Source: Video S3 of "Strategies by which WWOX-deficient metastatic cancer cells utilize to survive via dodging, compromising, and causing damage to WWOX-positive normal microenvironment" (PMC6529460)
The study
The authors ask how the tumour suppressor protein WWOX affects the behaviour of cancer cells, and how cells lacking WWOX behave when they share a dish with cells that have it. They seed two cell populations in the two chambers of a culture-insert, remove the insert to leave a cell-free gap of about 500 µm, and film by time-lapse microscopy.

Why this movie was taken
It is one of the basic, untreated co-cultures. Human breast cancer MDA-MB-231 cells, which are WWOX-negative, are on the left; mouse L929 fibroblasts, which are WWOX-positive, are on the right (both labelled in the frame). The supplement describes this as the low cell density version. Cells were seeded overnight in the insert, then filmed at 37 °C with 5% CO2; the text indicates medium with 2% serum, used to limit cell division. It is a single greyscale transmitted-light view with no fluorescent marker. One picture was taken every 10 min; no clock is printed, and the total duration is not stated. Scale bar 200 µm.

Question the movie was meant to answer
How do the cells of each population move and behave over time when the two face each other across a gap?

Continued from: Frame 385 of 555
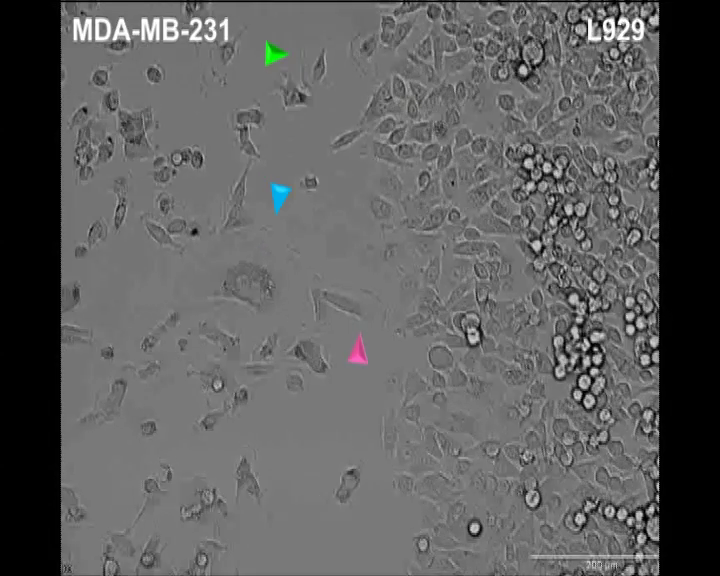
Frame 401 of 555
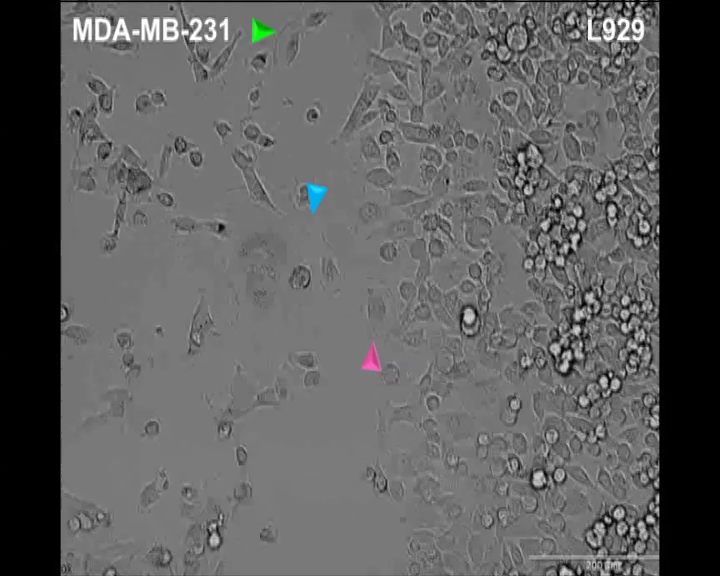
A second group of cancer cells now reaches the fibroblasts, each on its own. The marked cell beside the giant cell crosses about 50 µm and swings from an oblique spindle to lie thin and parallel along the L929 border. A small pair further along the gap covers a similar distance and stops at that border too. Neither enters the fibroblast band and no L929 cell rounds up beside them, so the border acts as a barrier or guide, probably through contact inhibition.

Other cells do the opposite. The two probable daughters of the first cell to touch L929 both keep their crescents on the side away from it, and the leading one moves another 40 µm or so toward the cancer side. Approach and retreat therefore occur along the same border at the same time.

The giant cell spreads along the gap into a pale sheet about 110-120 µm long, its outline almost lost, which fits strong flattening. Beside it, a cancer cell that had stretched between neighbours rounds into a granular ball, perhaps preparing to divide; detachment or early death could look the same.

Nearby, a cancer cell extends to its neighbours in a long chain, then recoils into a compact spindle, again fitting weak adhesion. The L929 front gains about 25 µm in 50 min, faster than before, and its bright clumps persist.

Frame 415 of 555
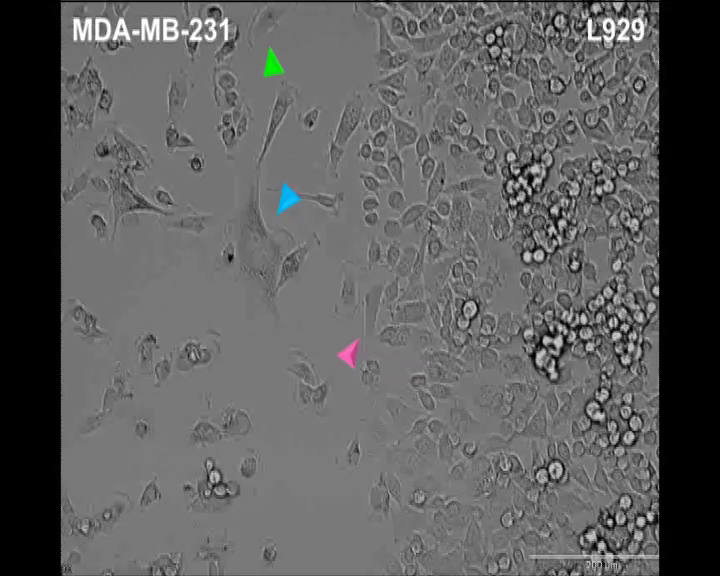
Over about 20 min the giant cell leaves its flat, nearly outline-free state and stretches into a tapered, tensed sheet about 250 µm long, lying along the gap. Its leading point meets the long tail of a spindle-shaped cancer cell, whose broad end faces away. The two are probably joined by adhesions and pulling against each other, although the giant cell could have extended on its own. Smooth, concave edges fit actomyosin tension.

The granular ball beside it re-spreads without dividing into an angular cell against its flank, so my division and early-death ideas weaken; temporary loss of adhesion fits better.

A compact cell nearby becomes a spindle and moves about 35 µm toward L929. In contrast, the marked probable daughter of the first cell to touch L929 goes on crawling away, about 60 µm obliquely behind a crescent facing the cancer side, and now has well over 100 µm of open substrate behind it. Single cells thus head both ways in the same conditions, so a shared attractive cue is still not evident. The L929 front advances only about 10 µm, and its bright clumps persist.

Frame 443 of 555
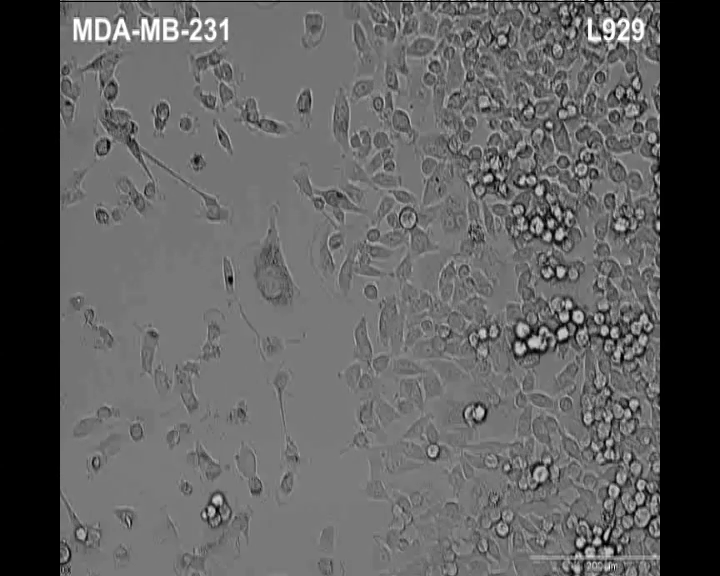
The giant cell loses its pull on the spindle neighbour and cycles through spreading and contraction. Their thin bridge breaks and the giant cell recoils into a granular disc, which fits stored actomyosin tension. It then sends out a faint lamella in nearly all directions, over 200 µm across and nearly reaching L929, before drawing in to a teardrop about 150 µm long. While it is flat, two pale oval bodies, each with a single dark dot, lie end to end inside it; in the teardrop they overlap into what looks like one large oval. So the cell is probably binucleate, and its apparent shrinkage is reversible, not decline.

The angular cell on its flank leaves, crosses about 100 µm in about an hour and ends elongated among the outermost spindle cells at the L929 border, without visible damage to either. Elsewhere cancer cells draw out tails over 100 µm long between neighbours, probably where rear adhesions release slowly.

The L929 front gains about 20-40 µm in places, further narrowing the gap. Deeper in the band, one bright clump loosens and some of its cells darken, suggesting reattachment and arguing against wholesale death.

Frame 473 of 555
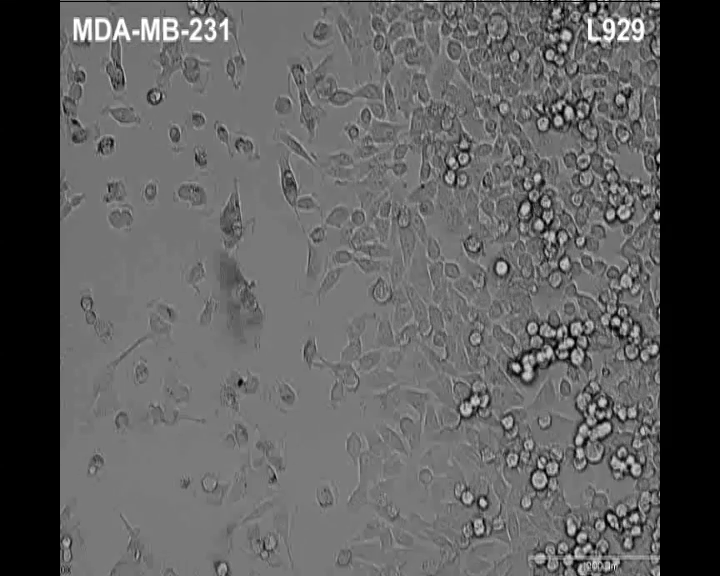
A second cancer cell meets the L929 border and then leaves it. The angular cell that had pushed in among the outermost spindles sends a broad protrusion back toward the gap, then withdraws about 90 µm in 50 min, rounding into a granular ball before stretching out as a spindle. At about 100 µm/h this is the fastest departure so far. It fits contact inhibition, but some of the spindles it left may themselves be cancer cells, so the partner is uncertain. No fibroblast rounds up there.

The giant cell first spreads into a broad, granular sheet around its clear nuclear area until it nearly vanishes, then gathers about 50 µm back toward the cancer side. Its dark patch is probably thickening after contraction. A long-tethered neighbour stretches toward it; its tether breaks, the cell rounds up, then re-elongates against the giant cell, probably as stored tension is released.

The dark-tipped cancer cell passes the giant cell and travels about 150 µm along the gap, again showing independent steering. A bright cancer cluster darkens and loosens, suggesting reattachment.

The L929 border advances unevenly, by up to about 50 µm near one end and little elsewhere; cancer and fibroblast spindles are hard to tell apart there. One bright L929 clump thins into a chain, while another persists; a new solitary bright sphere may be entering division.

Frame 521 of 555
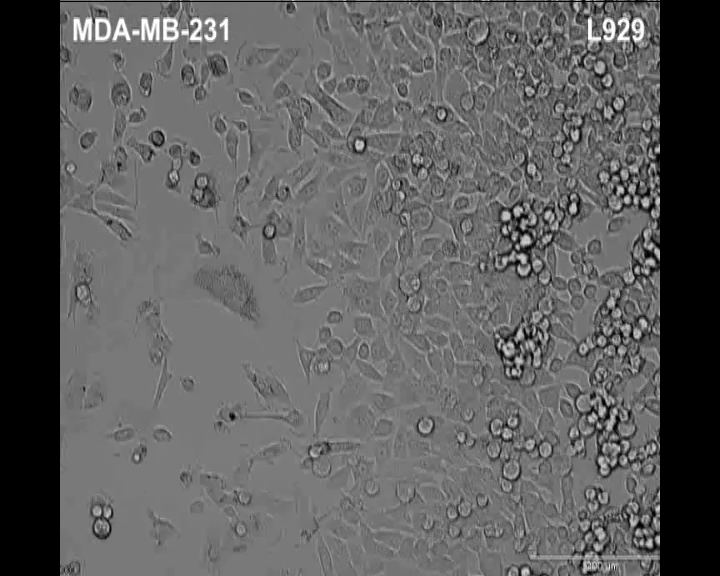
The populations begin to mix where the gap was narrowest. The L929 sheet gains very roughly 50-90 µm in about 2.7 h, and near one end its outer spindles and incoming cancer cells share the same substrate, so the gap there is nearly closed.

Yet another cancer cell approaches and recoils. The neighbour the giant cell had held stretches toward L929 on a long tail until its tip is at or near the outermost cells, then snaps back about 80 µm along that tail within about 10 min and becomes a granular ball. Elastic recoil after its front lets go would explain such speed; contact-triggered collapse of the front is possible. Bright round bodies appear in the ball and persist, fitting blebbing, early death or an engulfed cell. Other cancer cells in the mixing zone keep their shape, which argues against rapid killing by contact.

The giant cell repeats its spread-and-contract cycle with little net travel: a broad lamella, a band roughly 200 µm long, a disc, then a compact granular oval. The dark-tipped cell remains tethered to a partner by a long process.

Deeper in the band, the thinned L929 chain regathers into a tight clump, and the other one also compacts, so the reattachment I suggested was not lasting. Bare substrate beside them fits cell-cell adhesion outcompeting the substrate. The solitary sphere gives way to a short row of round bodies that dim, possibly division.

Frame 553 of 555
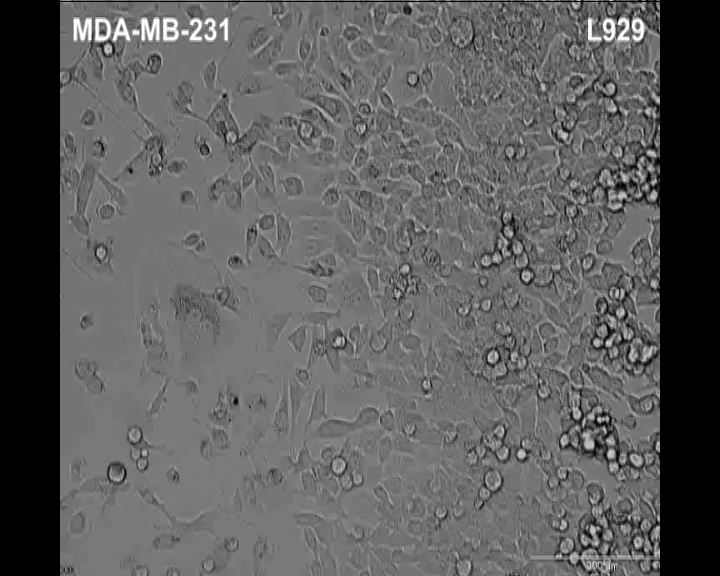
The movie ends with the two populations sharing one end of the gap, where cancer cells and fibroblasts lie side by side without mass collapse; toward the other end, some substrate is still open. The L929 sheet itself gains little in these 1.8 h, while cancer cells become denser on their side.

The granular ball with bright inner bodies re-spreads, contacts spindle neighbours and becomes an angular, motile cell about 90 µm away. A bright body remains, so early death weakens and a vacuole or engulfed cell fits better. Another vacuolated cancer cell stretches to about 200 µm, then recoils around its bright core. The dark-tipped cell loses its tether and compacts.

The giant cell spreads, contracts into a dark band and spreads again, shifting about 50 µm back toward the cancer side, so the directed travel it showed early on has not resumed.

Both L929 clumps nearest the gap shrink gradually, and flat cells occupy much of their place. Reattachment or detachment into the medium could explain this, so compaction was not a stable endpoint either.

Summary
MDA-MB-231 cells cross the gap as single crawlers, each turning on its own, while L929 cells advance as a cohesive, crowded sheet. Each picture is shown three times, so at one picture per 10 min the movie covers about 31 h. By about 4 h (frame 71), individual cancer cells lead with lamellipodia while the fibroblasts mostly hold their line. The L929 front then moves at roughly 10-15 µm/h, quickening at times: about 50 µm by 8 h (frame 143), 145 µm by 14 h (frame 257) and roughly 400 µm by 31 h (frame 553), though intermingled cancer cells blur the late border. Leading cancer cells crawl at 25-55 µm/h.

Around 15 h (frame 271), one cancer cell probably touches L929, slides along the border, then backs off about 100 µm in 3 h (frames 287-341). It probably divides, and a probable daughter continues the retreat (frames 371-415). Another cell reaches the border and withdraws about 90 µm (frames 443-460), and a third recoils at or near it (frames 490-493). Other arrivals stop or align with the border (frame 401). Mixing appears near frame 521, without mass collapse. The giant cell travels about 300 µm in its first hours, then reverses and cycles in place.

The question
The movie answers partly. It shows dispersed, frequently turning cancer cells and a coherent fibroblast advance. The L929 cells cover most of the gap. Retreat after reaching the front recurs but is not universal. It fits contact inhibition; in other work fibrosarcoma cells are repelled by epithelial cells through EphB2 and ERK (PMC6589087). Contact causes no evident rapid killing, although slower death or individual losses cannot be excluded.

The movie cannot attribute these differences to WWOX. The populations also differ in species, cell type and starting density, and it has no single-population control. In companion movies, cancer cells given MIF antibody advance as a broad front and join L929, and cancer cells pre-treated with a MEK inhibitor spread across to the L929 border. This suggests MIF and ERK signalling contribute, but the antibody movie starts with far denser cancer cells, so contact and secreted signals remain unseparated.

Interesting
1. The giant cancer cell forms when touching bodies merge (frames 13-31) and later shows two nuclei with nucleoli (frames 361, 379, 433). It reverses without touching L929 (frames 262-295), just after its tip lay against another cancer cell, then cycles between faint sheet and dense band. Binucleation is well supported; fusion versus failed division, and the cause of reversal, are not. DNA, membrane and actin reporters, conditioned medium and ROCK inhibition would test this.

2. The L929-occupied area grows about 2.7-fold by frame 401, some 22 h, without obvious thinning, and bright clumps form, loosen and regather. Cells at the edge of view also seem to drift slowly toward the gap, so influx probably adds to division; crowding may loosen adhesion. Expansion is certain; its cause is not. Nuclear tracking with EdU, mitomycin C and a viability dye would separate them.

3. Some cancer cells carry persistent bright round bodies yet recover motility: the granular ball re-spreads between frames 521 and 553. Vacuoles or engulfed cells (entosis, reported in some human cancer lines, PMC5505699) are possible. Recovery is moderately sure, identity low. Two-colour labelling with membrane and lysosome dyes would distinguish these.

